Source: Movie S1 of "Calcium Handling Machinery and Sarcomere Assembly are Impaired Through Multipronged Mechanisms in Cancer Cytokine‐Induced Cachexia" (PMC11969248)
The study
The authors model cancer cytokine-induced cachexia (CIC, a muscle-wasting condition) in cultured muscle cells by adding the pro-inflammatory cytokines TNF-α and IFN-γ, and examine muscle cell function and its molecular basis.

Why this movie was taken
It accompanies the contractility assay on myotubes differentiated for 5 days from mouse C2C12 myoblasts (cell source taken from the main text; the caption says only myotubes). Left panel: control. Right panel: CIC, treated in the main protocol with 10 ng/mL TNF-α and 100 ng/mL IFN-γ for 48 h. Cells on coverslips in differentiation medium were electrically paced at 40 V, 1 Hz, 4 ms pulses. This is transmitted-light imaging with no fluorescent marker described. The caption says the myotubes are pseudocoloured, but the frames seen look greyscale. Recorded at 15 frames/s, played at 20 frames/s; 50 frames in this file, no printed clock. Scale bar (right panel) 50 µm.

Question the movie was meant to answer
How do the myotubes in each panel behave during electrical pacing?

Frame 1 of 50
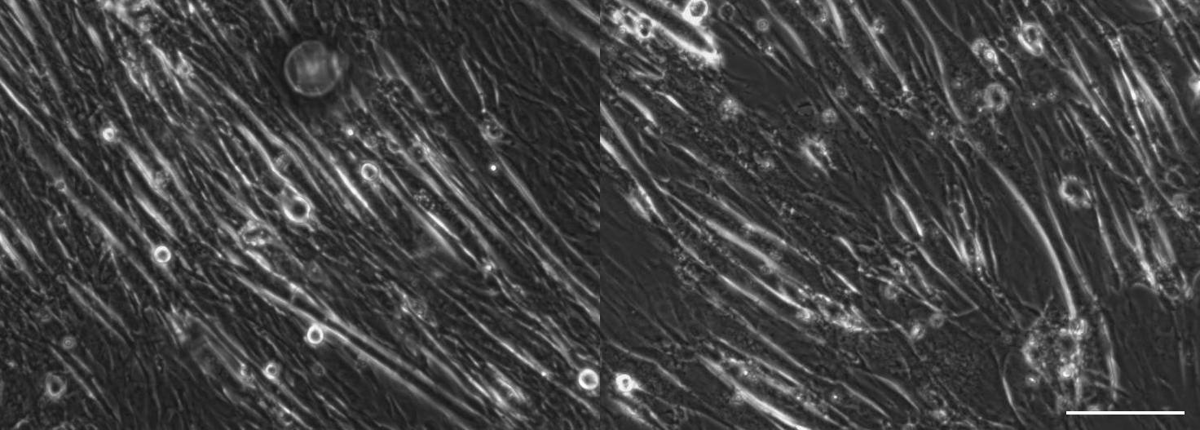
These C2C12 myotubes are multinucleate muscle cells formed by myoblast fusion, and the experiment asks whether they still convert electrical excitation into shortening after cytokine exposure. Normally a field pulse depolarises the sarcolemma, voltage sensors (Cav1.1) open the ryanodine receptors, and calcium leaving the sarcoplasmic reticulum frees actin for myosin; SERCA then pumps calcium back and the cell relaxes. Pacing at 1 Hz should demand one twitch about every 15 frames, so roughly three in this recording, provided the sarcomeres are mature.

In the control, long myotubes lie packed and largely parallel, with a few rounded, probably detached or dying cells among them. In the CIC culture, elongated myotubes persist, but bare-looking gaps separate them and granular, debris-like clusters gather around some ends. That fits cytokine-driven loss or thinning; in other work TNF-α and IFN-γ act through NF-κB and STAT1 to promote protein breakdown and suppress muscle gene expression. Uneven seeding or choice of field could also explain the gaps.

Phase-type contrast shows cell outlines, not calcium or sarcomeres, and a single frame cannot distinguish rest from contraction. Surviving shape therefore doesn't establish surviving function; rhythmic shortening in the coming frames would test it.

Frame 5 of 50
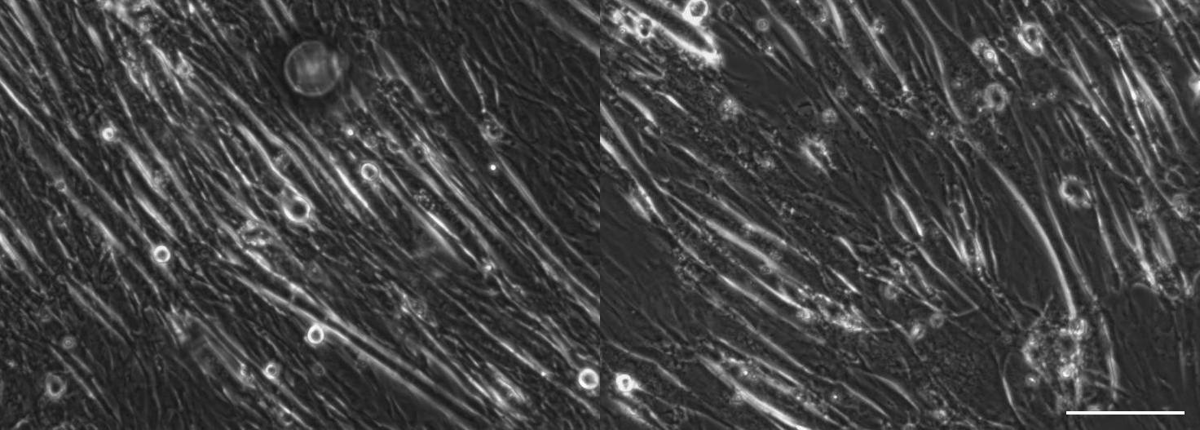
The control myotubes are already relaxing as the recording opens, probably from a pulse delivered just before it. Over frames 1 to 5, about 0.27 s at the stated rate, the fibres of the central bundle slide back along their length by up to about half a micrometre, fast at first and then more slowly. The rounded cell attached to the thick myotube returns by about 0.25 µm. The large rounded cell higher in the bundle barely moves, so this is local elastic recoil and not stage drift. Such a decaying return is what one expects once SERCA lowers calcium, troponin–tropomyosin again blocks myosin binding, and stretched adhesions and neighbours pull the fibres back out.

The CIC myotubes show no matching recoil. They keep their length and curvature to within about 0.1 µm, and the debris-laden clusters at their ends are not pulled. That could mean they did not respond, or that this field was filmed at a different moment of its pacing cycle, since no stimulus marker links the two panels. A full cycle of shortening and relengthening in one culture but not the other would tell these apart.

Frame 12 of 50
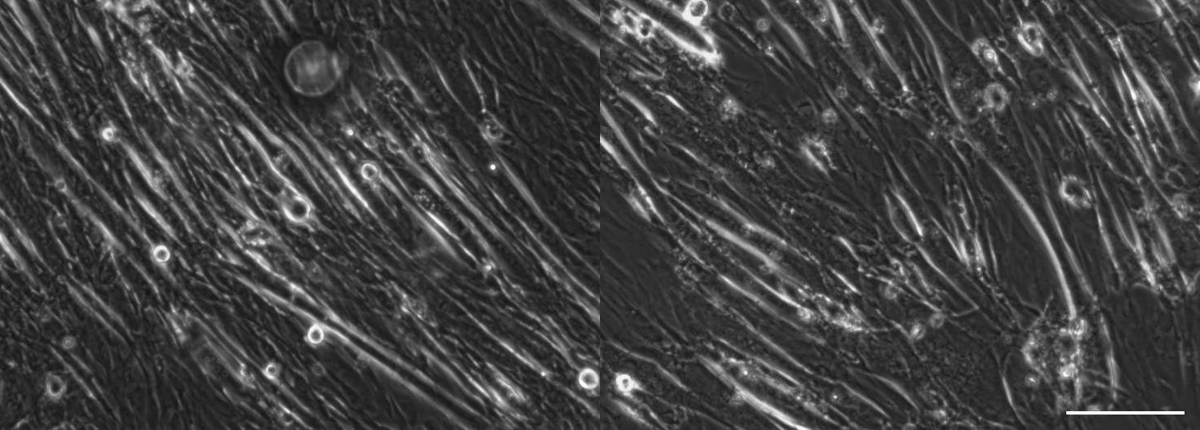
The control myotubes finish relaxing and then rest. The last traces of recoil fade by about frame 7, after which fibres, rounded cells and granular clusters in the central bundle hold position, apart from small jitter of one loosely held rounded cell. That plateau is the diastole-like pause in which calcium is back in the sarcoplasmic reticulum and the thin filaments are switched off. At frame 12 the thick myotube and a few neighbours shift by less than 0.1 µm, a hint that the next contraction may be starting.

The CIC myotubes are equally still: the long curved one neither straightens nor pulls on the debris-laden cluster at its end. About 0.73 s has passed since the first frame, so a nominal 1 Hz cycle isn't yet complete and their quiet doesn't prove that they cannot respond. It does argue against sustained rhythmic spontaneous beating or a slowly building contracture. Sarcomere force held nearly isometric by adhesion to the coverslip could still escape this contrast. The next frame should show whether the faint control movement grows.

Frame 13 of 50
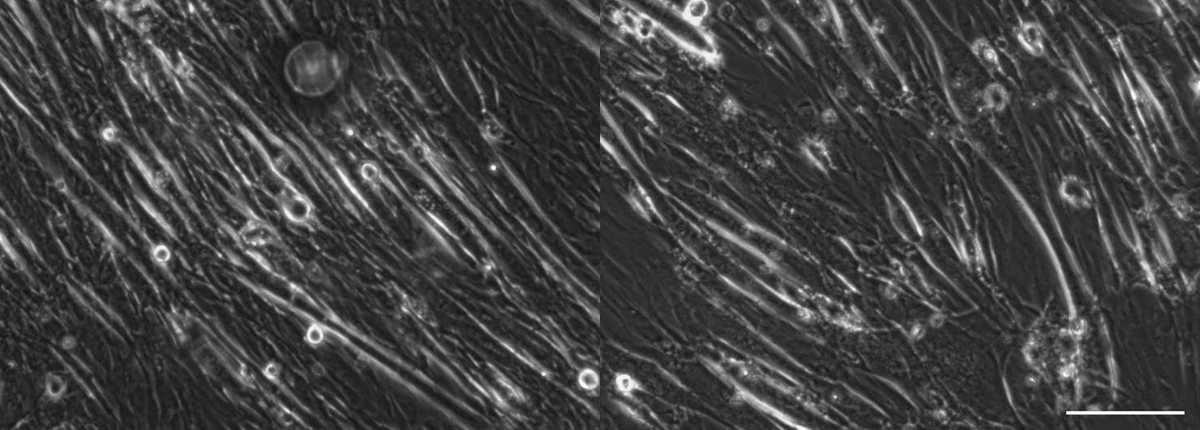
The control myotubes twitch. Within one frame, about 67 ms, several fibres of the central bundle shift along their length by roughly 0.3–0.6 µm. Fibres above the granular cluster and the rounded cell attached to the thick myotube move in opposite directions along the axis, toward each other, which is what shortening between two anchored regions looks like and what drift or a focus change would not give. The granular cluster is tugged and deformed by about 0.15 µm, while the large rounded cell barely moves. Many fibres move together, as expected when one field pulse depolarises them all. Such speed fits excitation–contraction coupling, in which calcium release takes milliseconds and cross-bridge force builds over tens of milliseconds. The earlier stillness was therefore rest between contractions.

The response is patchy: much of the field hardly moves, probably because fibres differ in maturity or in how firmly they are held.

The CIC myotubes show no matching movement: the curved myotube and its debris-laden end hold position to within about 0.1 µm. The two fields may not share the same pulse, so one frame doesn't settle their state.

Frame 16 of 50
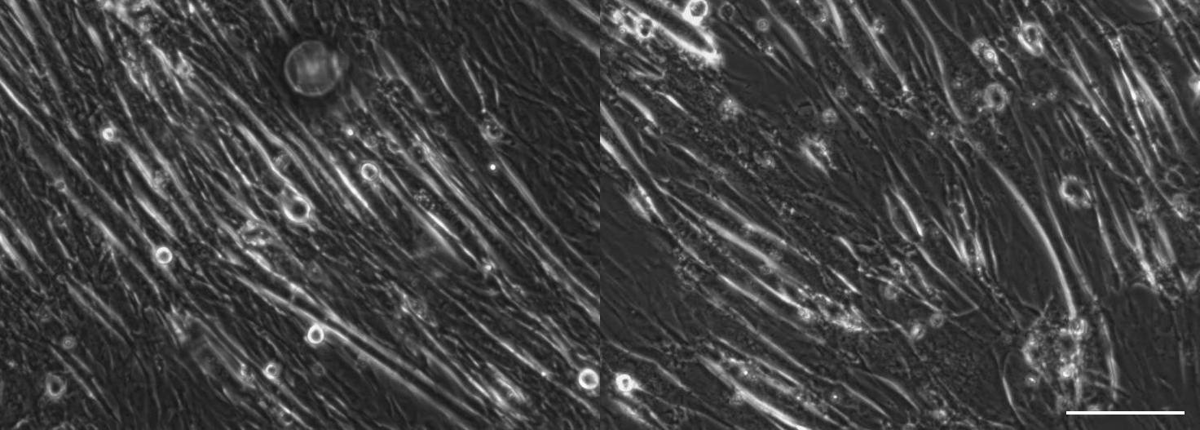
The control myotubes relax from the twitch. Taking the peak displacement at frame 13 as one, the fibres retain about half by frame 15 and a third by frame 16, so relaxation is half complete in roughly 0.13–0.15 s. It isn't uniform. The thick myotube and its attached rounded cell are almost back within two frames, while fibres higher in the central bundle hold their shortening for a frame or more and recoil later. Neighbours may differ in how fast SERCA clears calcium, or in the stiffness of the adhesions that re-extend them; this contrast cannot tell which.

A small rounded cell among the fibres behaves differently. It was hardly displaced at the peak, and now slides about 1 µm along the fibre axis as they relengthen. It probably was loosened by the pull and is being carried to a new resting place, so it is a poor gauge of fibre length.

The CIC myotubes remain still, including the curved fibre and its debris-laden end. A control response repeating at a regular interval would tie this movement to pacing.

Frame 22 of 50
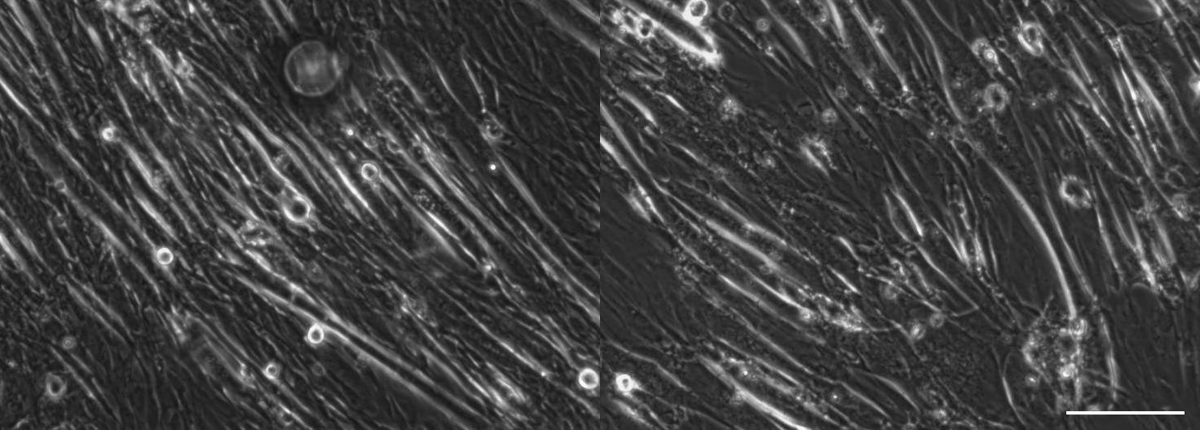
The control myotubes complete their relaxation and rest. The remaining third of the twitch displacement decays to about a tenth by frame 18 and is nearly gone by frame 22, as expected once calcium has been pumped back, myosin has let go of actin and adhesions have drawn the fibres out again. The granular cluster regains its form and the rounded cell beside the thick myotube sits where it did before the twitch. Complete recovery shows that this was a twitch and not lasting contracture or detachment.

Only the small rounded cell fails to return. It keeps creeping along the fibre axis, another half micrometre over 0.4 s, so it has probably lost its original hold and is settling against different fibres.

The CIC myotubes keep their length and curvature. A bright, loosely held body beside the bare area shifts steadily without any rhythm and without drawing in the neighbouring myotube ends, so I don't read it as contraction. About 1.4 s has now passed, so at least one 1 Hz pulse should have reached this culture without a resolvable shortening. That cannot say whether excitation, calcium release or sarcomere force is lacking.

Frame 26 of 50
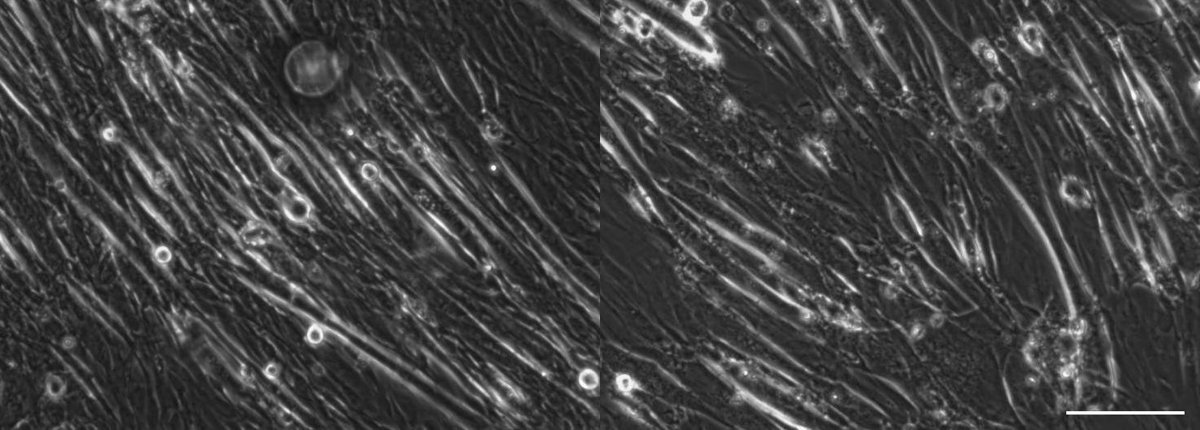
The control myotubes twitch again. They are at rest through frame 24, reach about 60% of full displacement at frame 25 and peak at frame 26, and the movement repeats the frame-13 pattern: the same central fibres and the thick myotube shift by about 0.3–0.6 µm, converging along the axis, and the granular cluster is tugged again. Return of the same pattern in the same fibres points to renewed calcium release and cross-bridge cycling in the cells competent to respond, not to random drift.

The small rounded cell, which had crept to a new place, is now pulled back about 1 µm along the fibre axis as the fibres shorten. It appears to have become coupled to a contracting fibre.

The onset comes between 12 and 13 frames after the first, about 0.84 s at the stated rate and sooner than the 15 frames expected at 1 Hz. Since the response is regular so far, the true frame rate or pulse interval may differ from nominal. In other work, C2C12 contractions follow 1 Hz pulses one for one (PMC3534077).

The CIC myotubes show no matching shortening: the curved fibre and its debris-laden end hold position.

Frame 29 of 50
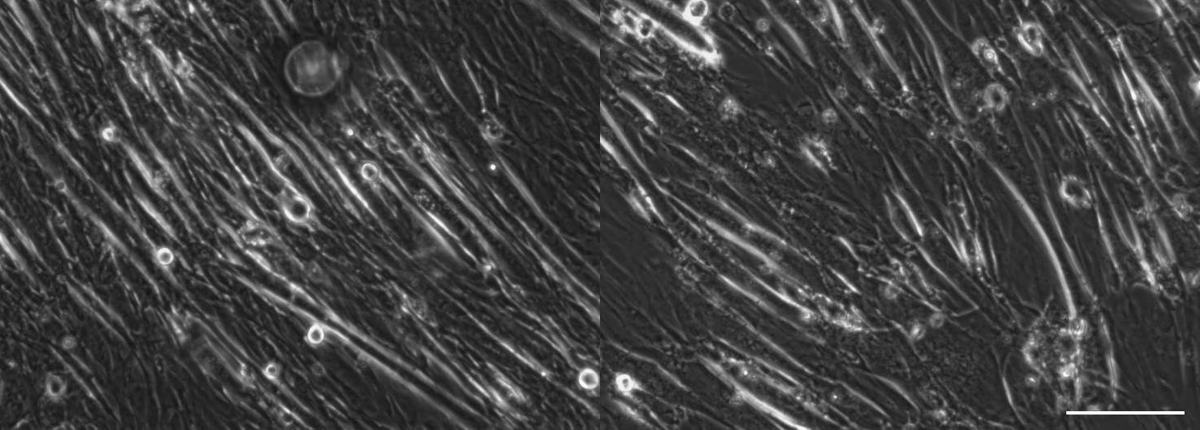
The control myotubes relax from their second twitch. Displacement falls to about 70% at frame 27, under half at frame 28 and a quarter at frame 29, so half-relaxation again takes roughly 0.13 s, as after the first twitch. The rounded cell on the thick myotube goes back by about 0.3 µm, nearly all of it within two frames. The granular cluster regains its form, and fibres higher in the bundle lag behind. That reproducible order suggests that each fibre has its own relaxation speed, set by calcium reuptake and elastic restraint.

The small rounded cell now recoils too: it moves back by about 1 µm, most of it by frame 27, and ends where it lay before this twitch. Its motion is therefore out and back with the fibre it touches.

The CIC myotubes still show no shortening. The loose body beside the bare area continues its slow shift, while the thin arc there and the nearby myotube ends stay put, so passive movement or a focus change is likelier than contraction.

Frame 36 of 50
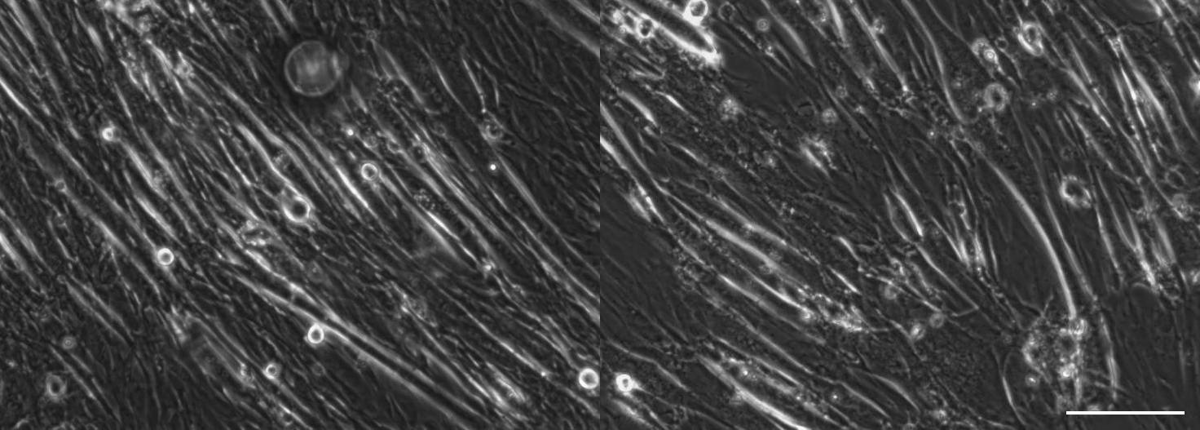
The control myotubes finish relaxing by about frame 32 and then rest. The last quarter of the displacement decays over roughly 0.2 s, after which fibres, granular cluster and rounded cells hold position, as expected once SERCA has cleared the calcium and the thin filaments are switched off. The small rounded cell stays close to the place it regained, creeping only about 0.2 µm. Full return before the next pulse means that twitches don't fuse and no contracture builds up. Contraction followed by full recovery, now seen twice, fits paced twitching far better than drift. If the spacing holds, a third onset is due around frames 37–38.

The CIC myotubes keep their length: neither the parallel fibres ending in granular debris nor the curved fibre shortens or pulls on its end. About 2.3 s has now passed, so at 1 Hz at least two pulses should have reached them without a resolvable twitch. The loose body beside the bare area moves on steadily, by micrometres and with no pulse, while the thin arc and adjacent myotube ends hold still. It is not evidence of sarcomere shortening.

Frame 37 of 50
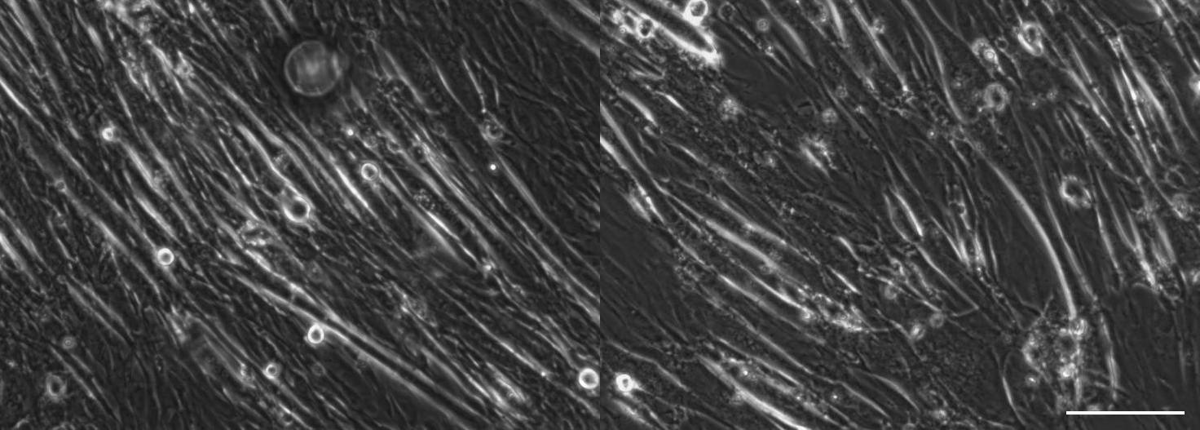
The control myotubes are still at rest. Fibres, rounded cells and the granular cluster in the central bundle keep the relaxed positions they held one frame ago, with no shift beyond noise. Calcium is presumably still held in the sarcoplasmic reticulum, with the thin filaments off, while the culture waits for its next pulse.

The pause is informative. The fibres have now been fully relaxed for about five frames, roughly a third of a second, so each contraction and relaxation ends well before the next begins. If the earlier spacing of 12–13 frames is set by the pulses, the third onset should come within the next frame.

The CIC myotubes are likewise unchanged: the curved fibre and debris-laden ends hold position, and the arc by the bare area keeps its form. At this moment the two cultures cannot be told apart, since competent resting fibres and failed fibres look the same.

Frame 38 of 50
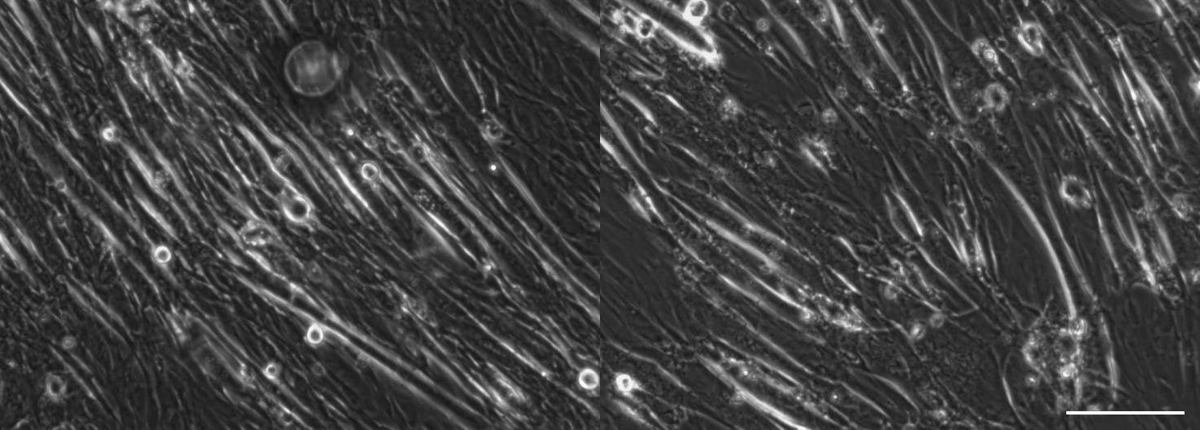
The control myotubes twitch a third time, going from full rest to essentially full shortening within one frame, about 67 ms. The same central fibres and thick myotube shift by about 0.3–0.6 µm and converge along the axis. The cluster between fibres is tugged, and the small rounded cell is pulled back roughly 1.5 µm along the fibre axis. The large rounded cell barely moves and the one further up the bundle stays put, so individual fibres are pulling, with cross-bridges working against adhesion to the coverslip and neighbours. The pattern of movement nearly duplicates that of the second twitch, which means the same fibres respond each time.

Onsets lie near frames 12, 24–25 and 37–38, evenly spaced at about 12.7 frames as expected of a paced response. That is 0.84 s at the stated rate. If the pulses really came at 1 Hz, the camera ran nearer 12.7 than 15 frames per second.

The CIC myotubes still show no shortening: the curved fibre and its debris-laden end hold position within about 0.1 µm.

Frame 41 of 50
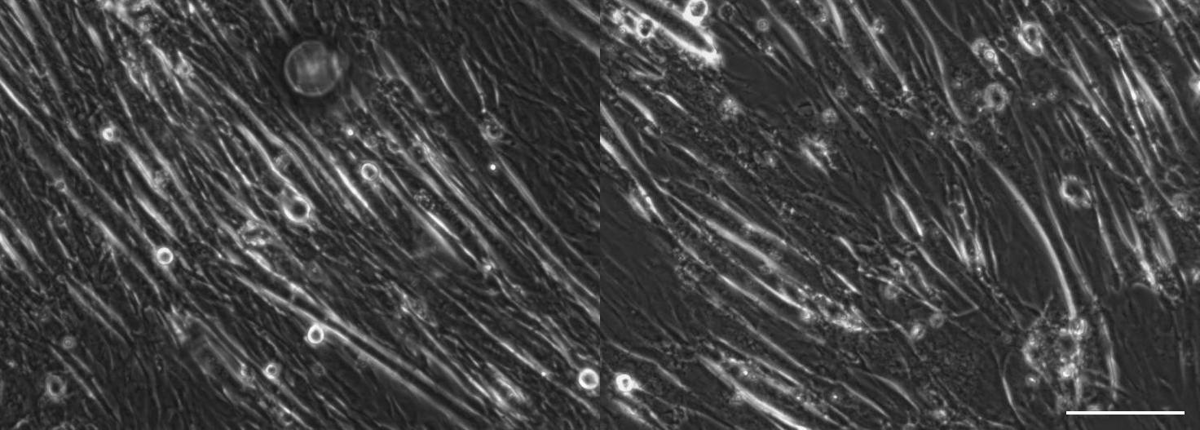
The control myotubes relax from their third twitch. Shortening is still nearly complete at frame 39, then falls to about 60% at frame 40 and under 40% at frame 41. The order is the same as before: the thick myotube and its attached rounded cell recoil first, by about 0.3 µm, while fibres higher in the bundle hold on longer. The granular cluster regains much of its form. Half-relaxation of about 0.13–0.2 s is plausible for cross-bridge pulling ended by calcium reuptake, with elastic neighbours re-extending the fibre.

The small rounded cell goes back by about 1.1 µm between frames 38 and 41, most of it by frame 40, so it is recovering with its fibre and not being pushed onward. Three responses of matching place, size and time course make paced twitching the firm reading.

The CIC myotubes stay unshortened through a third control response, and the curved fibre's debris-laden end is not pulled. The block could lie in excitation, calcium release or the sarcomeres.

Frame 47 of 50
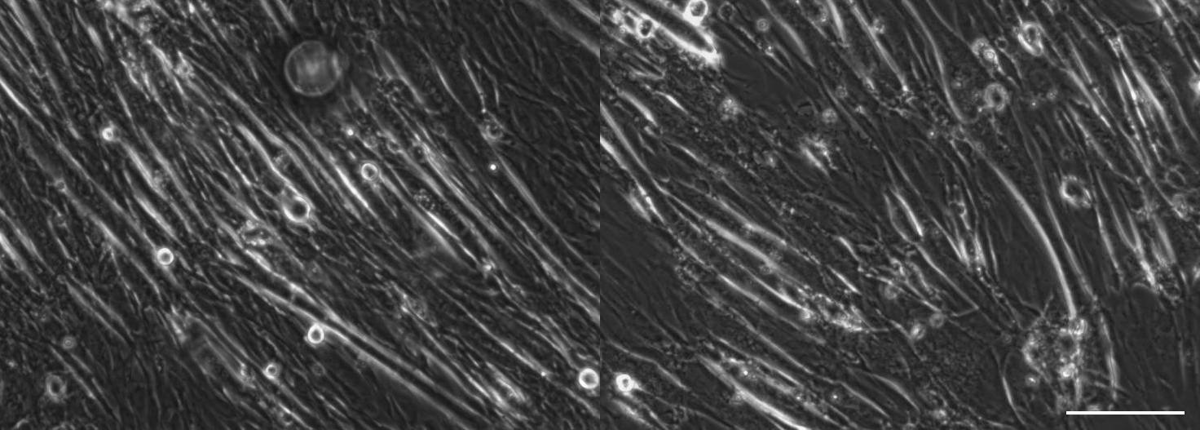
The control myotubes complete their third relaxation and rest. The remaining displacement decays smoothly to about a tenth by frame 44 and is essentially gone by frame 47, and the rounded cells and granular cluster sit in their relaxed positions. Each response has now relaxed fully before the next, with no build-up of shortening and no loss of amplitude across three twitches. That is expected at a pacing rate slow enough for SERCA to refill the sarcoplasmic reticulum between pulses, though calcium itself isn't seen here. At a spacing of about 12.7 frames, the next onset is due around frame 50, at the very end of the recording.

The CIC myotubes also keep their length, and the curved fibre does not pull on its debris-laden end. The arc beside the bare area and the neighbouring ends hold still; only the loose body nearby has shifted. About 3.1 s has passed, long enough for about three nominal pulses, without a resolvable CIC twitch. Movement below about 0.1 µm, or isometric force, could still be hidden.

